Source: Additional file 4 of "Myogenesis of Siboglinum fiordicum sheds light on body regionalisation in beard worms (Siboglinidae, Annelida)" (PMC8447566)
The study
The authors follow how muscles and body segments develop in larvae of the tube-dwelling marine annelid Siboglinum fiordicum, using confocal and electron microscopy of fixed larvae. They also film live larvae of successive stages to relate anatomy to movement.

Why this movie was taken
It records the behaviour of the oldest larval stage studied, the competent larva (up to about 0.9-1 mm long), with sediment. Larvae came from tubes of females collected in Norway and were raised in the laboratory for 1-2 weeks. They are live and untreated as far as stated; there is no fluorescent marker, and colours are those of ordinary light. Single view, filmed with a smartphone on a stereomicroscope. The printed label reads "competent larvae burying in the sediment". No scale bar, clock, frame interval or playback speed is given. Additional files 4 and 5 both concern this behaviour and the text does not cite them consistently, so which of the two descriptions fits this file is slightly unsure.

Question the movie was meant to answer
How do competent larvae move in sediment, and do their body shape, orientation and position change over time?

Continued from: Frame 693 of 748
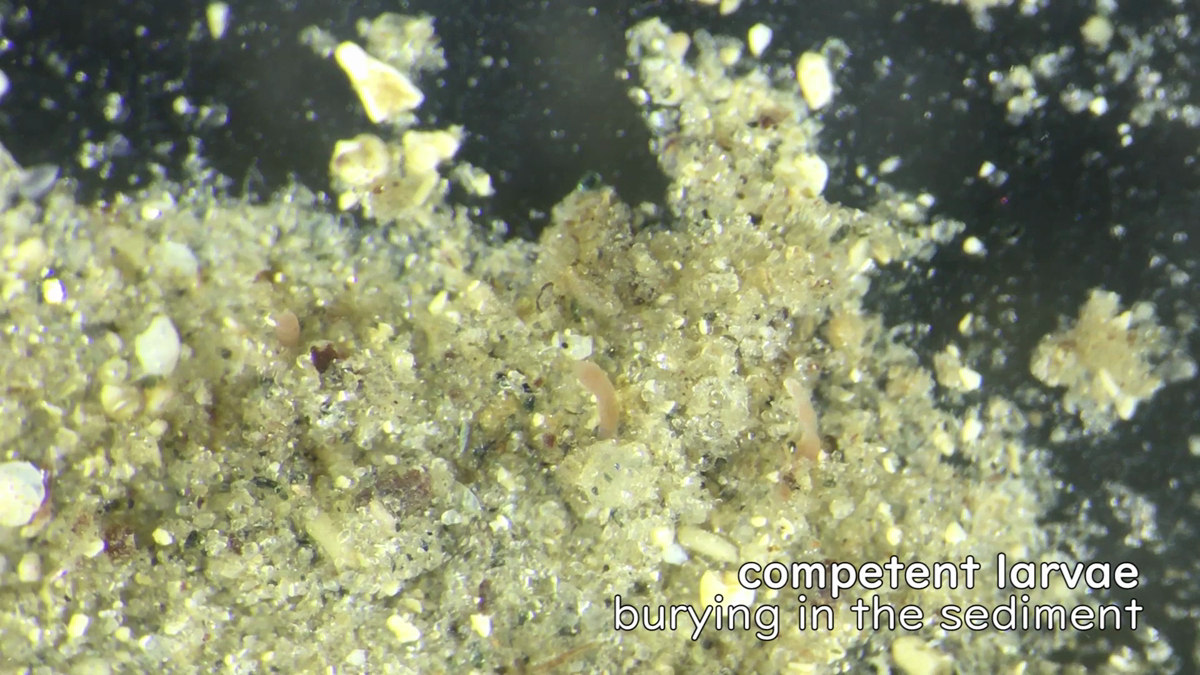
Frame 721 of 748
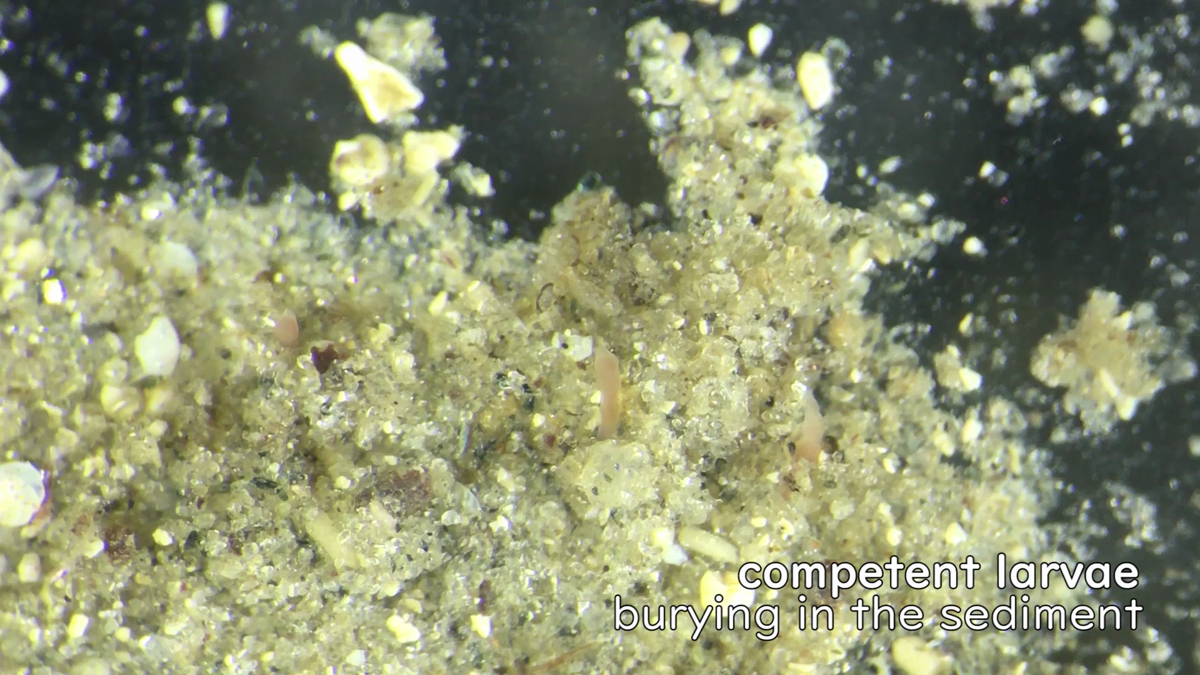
The central larva completes its rise, straightening from its curve into a long, nearly upright column. Its free end swings steadily away from the left larva while the base stays beside the same clump, so longitudinal fibres on the two sides are probably returning to balance. The exposed body is now roughly a tenth longer than the extended posture that ended the first cycle, and it also slims a little. Relaxed, stretched fibres, a tip swinging into the plane of view, or trunk drawn out from beside the clump could each contribute. Two cycles have thus ended with the larva at least as exposed as before.

The right larva does the opposite: its slender column leans toward the central animal and gradually becomes a shorter, broader-based bottle with a narrow pale tip, as in its earlier withdrawal. Longitudinal contraction at nearly constant volume fits this. As its tip withdraws from over the bright grain and swings upright, that grain slides outward with it by about a quarter of the trunk's width, and sediment just below it follows. The body is therefore moving loose surface grains, by pulling on them or by giving up space, although burial progress remains unproven. The left larva scarcely changes.

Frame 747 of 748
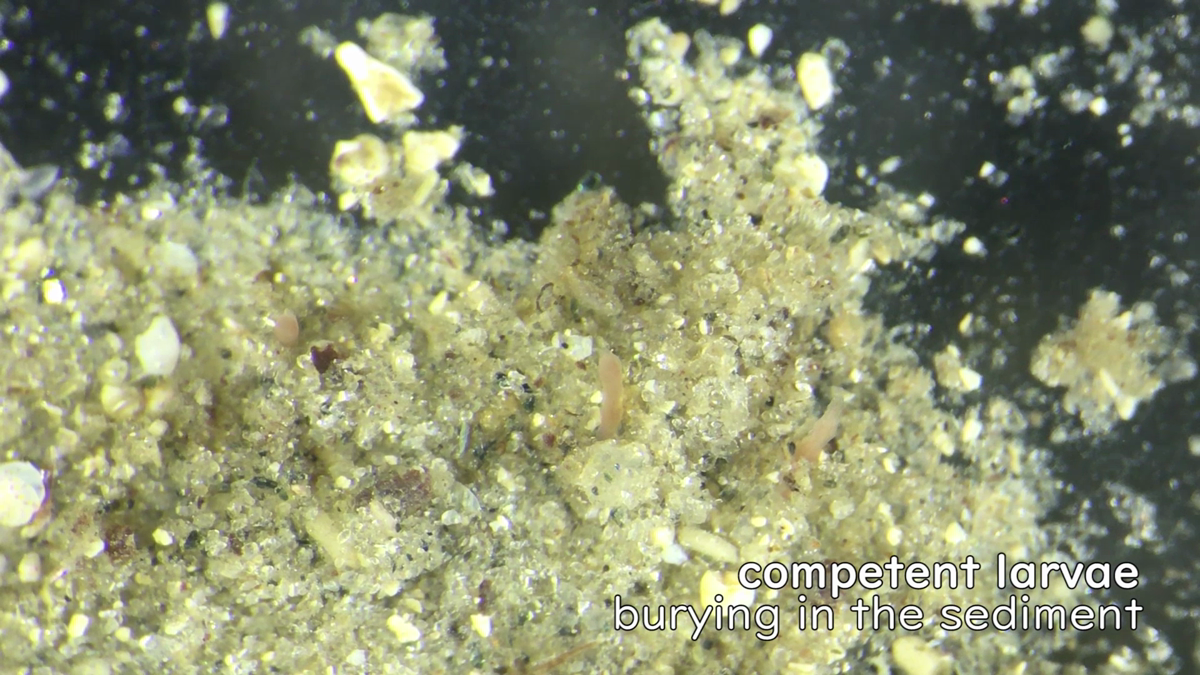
The right larva swings its free end over, away from the central animal, and stretches out again. It first loses its slight inward lean while staying short and broad, then tips steadily outward and lengthens into a slender, slanting column that nearly holds at the end. Longitudinal fibres on the outer side are probably pulling while those opposite relax and stretch; a tip swinging into view could add length. As the body leaves, the bright grain on its inner side turns and slides further outward, ending more than a third of a trunk's width from where it lay before the tip crossed it, with sediment below it following. This is the clearest grain movement in the scene. Mucus or chaetae may have pulled the grain, or it may have slumped into the vacated space. The leaning trunk partly covers a dark grain beside its base, which does not itself move clearly.

The central larva shortens slightly to a blunter column beside the same clump, and the left one barely changes. The movie thus ends with all three still exposed near their original places: shape and orientation change repeatedly and mostly reversibly, and nearby grains are nudged, but net burial is not demonstrated. These larvae may be working against anchored hidden ends.

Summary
Competent *Siboglinum fiordicum* larvae are soft worms whose longitudinal muscle shortens or bends a body of nearly constant volume. In the preceding stage the posterior trunk has only longitudinal muscle, with easily stretched cells (additional file 3), so lengthening here may need little circular squeezing. Muscle roles are inferred from shape. Three larvae stay partly exposed, each with its other end hidden and probably held among grains. A companion film shows this stage burrowing head down with a tapering, translucent posterior end exposed (additional file 5), so the free ends here are probably posterior.

The central larva retracts, bends and points its tip at the viewer (frames 91–133), then re-extends (133–235). It next bends sharply toward the left larva (by 271), gathers into a plump bean (311–353), unfolds into a crescent (377) and straightens (405). It repeats this sequence: bend (by 563–585), gather (631), unfold (671), straighten (693–721). The right larva is nearly still until 405, apart from a brief tip flick near 207–225, then shortens (451), extends (491), hooks its tip outward (563–585), re-extends (631), bends inward and withdraws (693–721) and leans out in extension (747). The left larva alternates between knob and oval. Withdrawals mostly reverse, while grains touching the larvae shift with them: beside the left larva by about a tenth of its width or a little more (271–311), returning by 353, and beside the right larva's tip reversibly (451–491), then by more than a third of its trunk width (693–747). Grains away from the larvae stay still.

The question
The movie answers partly. Body shape and orientation clearly change: the central larva is a leaning column at 169, a crescent at 377, a low arch at 585 and an upright column at 747, while the right larva hooks at 585 and slants at 747. The larvae move by bending, shortening and extending the exposed body from an apparently held base, and they push or pull the grains they touch. Position hardly changes: all three remain near where they were at 91, and the central one ends at least as exposed as it began. Net burying, as the label states, is therefore not demonstrated here. Hidden ends, a single view and unknown playback speed leave anchoring, depth, speed and the roles of cilia and chaetae unresolved.

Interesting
1. The central larva twice bends to the same side, gathers, unfolds and straightens (about 271–405 and 563–721). If its head is buried, this could be the posterior twisting that assists head-first burrowing, without net progress in this clip. Confidence is moderate for the pattern and low for its purpose: there are two cycles in one animal, and the grains may constrain its direction. Long timed recordings of many larvae, with and without sediment and with a side view of the head, would test it.

2. The larvae mostly act independently, even in opposite ways (631), although all three change close together before 563. This suggests internally generated movement, with an occasional shared stimulus possible. Confidence is moderate for independence and low for the stimulus. Controlled vibration or light pulses, compared with undisturbed periods, would test it.

3. Grains follow the larvae and often return with them, around the left larva (235–353) and at the right larva's tip (405–491), so the bodies are mechanically coupled to the sediment. Chaetae, mucus or simple pressing could do this, and chaetal gripping is reported for this stage (additional file 6). Confidence is high for the local grain motion and low for the means. Tracking marked grains from the side, with chaetae in view, would separate these.

